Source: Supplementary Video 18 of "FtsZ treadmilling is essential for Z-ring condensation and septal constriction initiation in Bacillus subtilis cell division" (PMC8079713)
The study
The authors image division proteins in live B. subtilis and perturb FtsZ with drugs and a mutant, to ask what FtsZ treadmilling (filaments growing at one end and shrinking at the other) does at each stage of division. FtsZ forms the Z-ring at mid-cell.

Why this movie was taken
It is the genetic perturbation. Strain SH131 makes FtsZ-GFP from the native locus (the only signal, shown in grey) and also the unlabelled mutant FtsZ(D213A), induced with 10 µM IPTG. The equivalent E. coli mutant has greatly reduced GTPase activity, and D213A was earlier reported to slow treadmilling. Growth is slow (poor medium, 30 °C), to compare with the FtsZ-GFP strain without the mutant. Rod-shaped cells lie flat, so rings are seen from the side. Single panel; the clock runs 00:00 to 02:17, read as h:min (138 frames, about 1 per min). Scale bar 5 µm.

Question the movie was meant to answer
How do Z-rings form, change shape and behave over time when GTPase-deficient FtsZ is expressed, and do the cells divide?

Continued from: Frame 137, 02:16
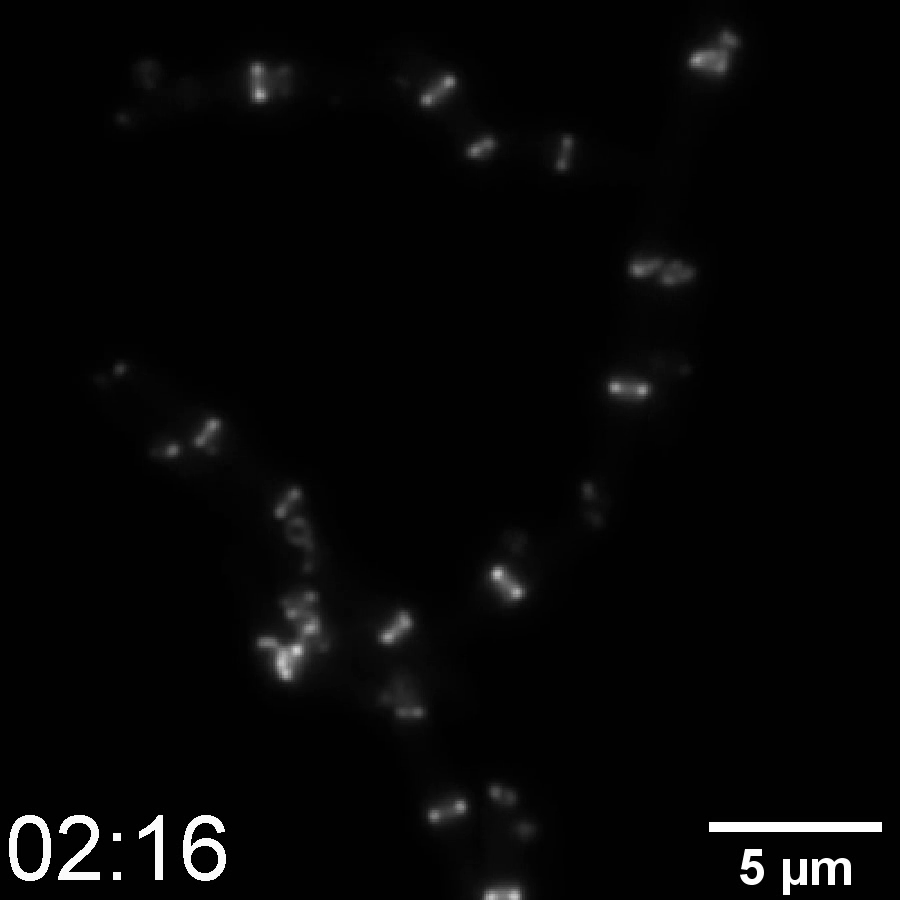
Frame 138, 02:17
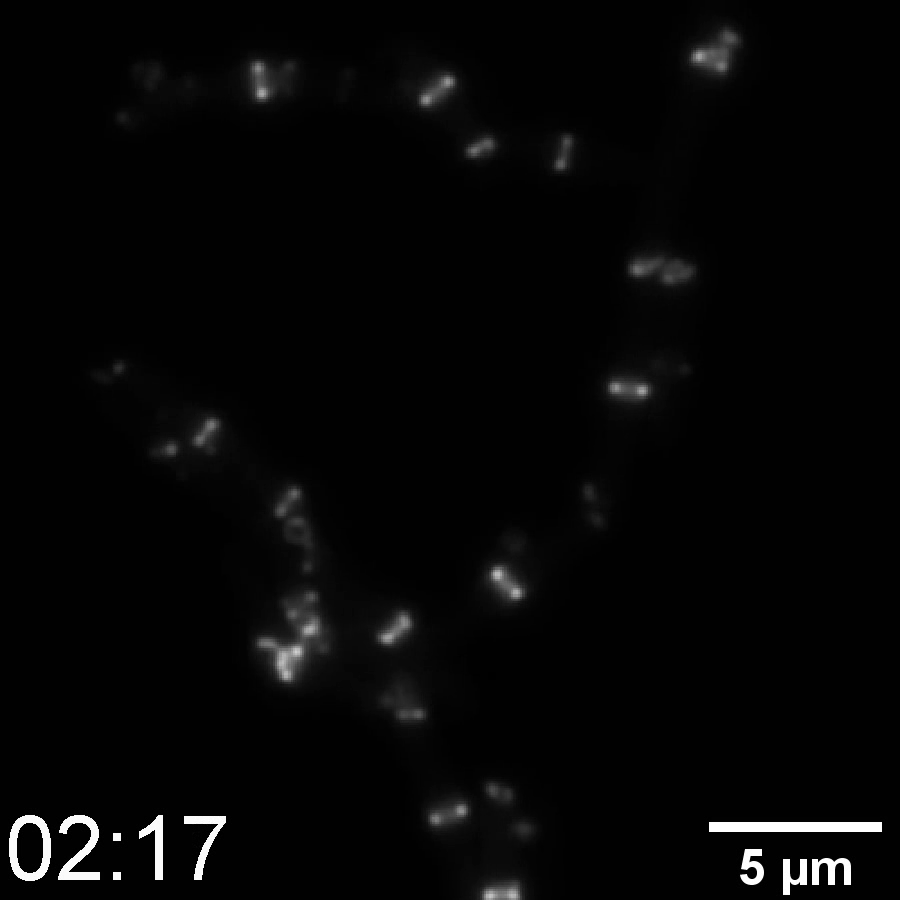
FtsZ assemblies barely change in this last minute: the X-shaped and multi-spot clusters, the loop and the older upper-left mid-cell ring all keep their form. In wild-type B. subtilis, treadmilling runs at tens of nanometres per second, so subunits could turn over within a minute while the overall shape persists. Stable shapes here therefore do not measure treadmilling. The uppermost right-hand cluster resolves into three spots, and a very faint transverse band appears between the upper-left chain's crisp bar and the next ring. It could be a nascent ring, but one frame cannot distinguish that from flicker. The ring in the lower chain's outer cell is now a spot.

Over the whole movie, FtsZ still condenses at regular sites and cells divide despite FtsZ(D213A). Many rings splay before or during constriction, some wait long before narrowing, and their FtsZ lingers near new poles. In a comparable movie of the strain without the mutant, rings narrow as single tight bars and then clear within minutes. Slow turnover probably impairs the sorting of filaments into one tight ring, though neither movie measures turnover.

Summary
FtsZ polymerises with GTP into membrane-anchored filaments, and hydrolysis lets them treadmill, condense into a mid-cell ring and support septum synthesis. Here FtsZ-GFP reports assemblies that probably also contain unlabelled FtsZ(D213A). At 00:00 most rings are compact. Several shrink to points by 00:46, one in about 12 minutes, and new rings condense as they finish. Daughters of two lower-chain divisions later slide past each other (00:57–01:58), supporting completed septa.

From about 00:57, many rings splay into X, Y or triangular clusters, yet most of those that can be followed still narrow. The lowest ring goes from about 1.1 to 0.65 µm (00:34–01:04) and its halves later part; the second right-hand ring narrows as two arcs, from about 0.95 to 0.6 µm (01:20–01:50), and hinges open at 02:16; the triangular cluster shrinks from about 1.0 to 0.45 µm (01:33–01:58); and an outer-cell ring becomes a spot by 02:17. The X-shaped and multi-spot clusters do not clearly constrict. New rings condense beside several old sites, and the Y-shaped cluster fades as its neighbours brighten. Slow turnover probably hinders filament sorting without abolishing it.

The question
Z-rings form at regular sites, some within ten minutes, but many lose order or never condense fully. Most followed to the end nevertheless narrow, and sliding daughters show that cells divide, including in the long right-hand gap, where a septum unseen by FtsZ separates two cells (from 01:51). Delay is uneven: the triangular ring takes about 90 minutes from first appearance to a spot, and the upper-left ring stays wide for over 90 minutes. In the strain without the mutant (Supplementary Video 1, one lineage), rings that appear after a division close in about 50 minutes as tight bars and clear within minutes, although early assemblies there are also unstable. The study's own counts for mutant expression fit: 54% of 74 nascent rings had not fully condensed before constriction began, and constricting rings stayed about 65 nm thicker than wild-type. Division is disturbed and sometimes delayed, not blocked. Septa, treadmilling and mutant level are not visible here, so slowed treadmilling is inferred.

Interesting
1. Splayed rings still constrict, one as two parallel arcs 0.6–0.8 µm apart. Tight condensation may help septation start, while wall synthesis can then carry it on; treadmilling is reported to be dispensable once constriction has begun in B. subtilis (PMC10994842). The narrowing is fairly certain; whether the arcs share one septum or already mark two poles is not. Image FtsZ with a membrane dye and labelled wall synthesis.

2. FtsZ lingers near new poles after division (00:57–02:17). Wild-type cells also keep polar FtsZ briefly, until it is redistributed to mid-cell by a process that needs Min (PMC7078482), so lingering itself is not abnormal. It looks longer here than in the control cell, perhaps because mutant filaments disassemble slowly. Confidence is moderate. Measure polar persistence with and without induction, and in minD cells.

3. New rings flank old sites, at probable quarter positions, sometimes before the mid-cell ring narrows (01:25–02:10). The control cell also starts flanking bands before finishing, but around a ring already narrowing. Site selection may therefore follow chromosome segregation while mid-cell constriction lags. The fading of old clusters could be competition or normal recycling after division. Label DNA and track photoconverted FtsZ.

